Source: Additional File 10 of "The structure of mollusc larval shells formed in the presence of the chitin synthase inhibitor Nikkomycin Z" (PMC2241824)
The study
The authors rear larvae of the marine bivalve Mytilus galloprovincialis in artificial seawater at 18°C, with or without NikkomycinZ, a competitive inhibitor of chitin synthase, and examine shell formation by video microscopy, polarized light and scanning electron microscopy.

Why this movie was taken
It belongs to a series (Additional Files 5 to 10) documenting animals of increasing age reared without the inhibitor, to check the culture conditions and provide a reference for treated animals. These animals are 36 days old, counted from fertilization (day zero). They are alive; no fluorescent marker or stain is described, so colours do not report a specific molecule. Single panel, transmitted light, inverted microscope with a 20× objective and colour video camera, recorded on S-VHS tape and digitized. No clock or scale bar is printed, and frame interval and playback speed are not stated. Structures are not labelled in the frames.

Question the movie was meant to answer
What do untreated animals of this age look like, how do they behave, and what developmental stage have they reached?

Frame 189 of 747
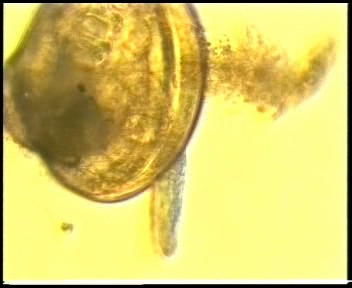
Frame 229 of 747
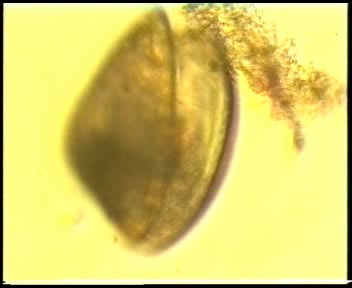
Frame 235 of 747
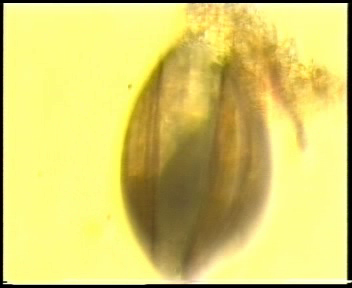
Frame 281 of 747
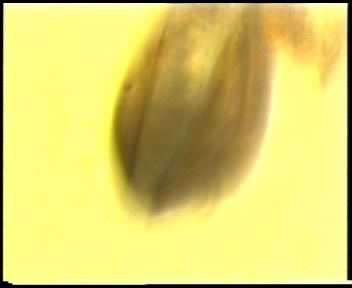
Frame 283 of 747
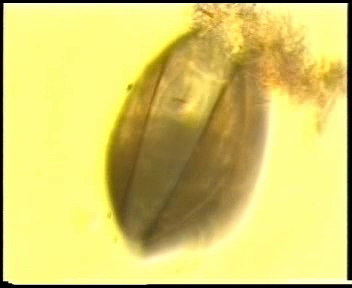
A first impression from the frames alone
The foot changes sides: it emerges on one side of the clump early and on the other side later. Seen: going round the shell in the same direction from the umbo, the order at 64-214 is umbo, foot, clump, looped tissue. At 384-661 it is umbo, clump, foot, looped tissue. The looped tissue keeps roughly the same handed position relative to the umbo, so a simple flip to the opposite face does not easily explain the swap. By rough estimate from the sheets, the foot exit moves by tens of degrees along the margin and the clump shifts less. Known: a mussel foot normally leaves the gape toward the anterior ventral side. Inference: while out of sight during the on-edge episode, the foot may have been re-deployed through another part of the gape, perhaps around an obstacle or attached thread. The notes treat the exit site as constant.

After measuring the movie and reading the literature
Young mussel moves its foot past attached clump
In one film of one 36-day-old mussel, the foot goes in on one side of a clump stuck at the shell opening and comes out on the other side, once, while the same shell half appears to face the camera.

This is one event in one animal, and no other film can test it: the 31-day film shows only a foot nub without clump or umbo. The foot was not followed inside the shell, so how and why it moved is untested.

A young mussel's foot comes out through the slit between the valves. The first reader saw it on one side of a brown clump early in the film and on the other side later. The order is reversed in all 24 frames read: the foot precedes the clump in 12 of 12 early frames and follows it in 12 of 12 late frames. Where the umbo is visible, the foot exit goes from about 125° to about 181° from it. The clump contact moves too, by about 25 to 40° the other way, so the swap is shared between them.

Some measurements weaken the case. The looped tissue, which I first took as a fixed reference, scatters between 196 and 280° early on, and the foot-to-loop angle overlaps between early and late frames in the second reading. Frames 121 and 131 come close to crossing. A model of tilt and parallax gives errors up to about 23° in the foot-clump separation, too small for the mean change of 80 to 87° but enough to blur the narrowest pairs.

A flip is unlikely. While the animal stands on edge, the near valve's margin sweeps across and returns without crossing the other margin, and gland and loops keep their sides in 12 of 12 frames. Most jumps in the film align as stage shifts; three pairs do not align well, and 227-233 looks like fast tilting.

What is seen is that the foot shortens into the lower gape at 223-227 and a rounded tip slides out at the upper gape at 357-373, beyond the clump. So withdrawal and re-extension are supported. An obstacle or thread is not shown: a dark band joins foot base and clump at 675-699, but it may be the contracted foot.

The paper says only that the foot is functional at this age; Figs 1, 4 and 11 and the S11 tables add nothing on it. The nearest opened paper says that larvae of this species explore with the foot and withdraw it. What is left as new is this single side change, most likely ordinary foot reorientation. Filming several clean and tethered juveniles with a marked rim would test it.

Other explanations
1. The other valve faces us later. For: foot-before-clump order would be kept in a mirror image. Against: gland and loops keep sides in 12/12, and valve margins return without crossing. Against that defence: loop identity is inferred and the two defences use one reader. About 0.06.
2. The clump slid and the foot hardly moved. For: clump contact shifts -25 to -40°, and the foot-to-loop angle overlaps in the second reading. Against: the foot shifts +55 to +60° from a visible umbo (8 early, 6 late frames). Sole cause about 0.06; contributor likely.
3. Tilt and parallax. For: the model gives up to about 23° error in separation and 19° in foot angle at 50° tilt. Against: the mean separation changes by about 80-87°. Sole cause about 0.05.
4. Splice or different animal. For: three frame pairs remain poorly aligned. Against: the same clump and continuous shapes through 221-237 and 353-373. About 0.01.

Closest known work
Nearest opened: PMC3522625 (passages). M. galloprovincialis pediveligers explore the substratum by crawling with a foot also used for byssus secretion, and can withdraw it. Same species and general behaviour. Left as new: only this one instance of a foot re-emerging on the other side of an attached clump.
PMC6193008 (opened, a check, passages): oyster pediveligers explore by sequences of foot contractions; different species, no change of exit site in the passages read.
PMC5911496, PMC9957406 and PMC6193707: abstracts in search only, other questions. Six searches found no matching account; classic larval-mussel papers were not reachable.

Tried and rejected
Looped tissue as a tight internal control: dropped after the second reading showed 196-280° scatter. My earlier estimate of 10-15° parallax: replaced by the model's up to about 23°. Eyespot as side marker: not used, because one per side is expected. Automatic outline and deprojection: clump, foot and frame edge contaminate the mask. Following the foot inside the gape at 237-345: rounded structures cannot be told from viscera or gill. Mirror comparison of umbo-up frames: late frames match early ones unmirrored, judged by eye.

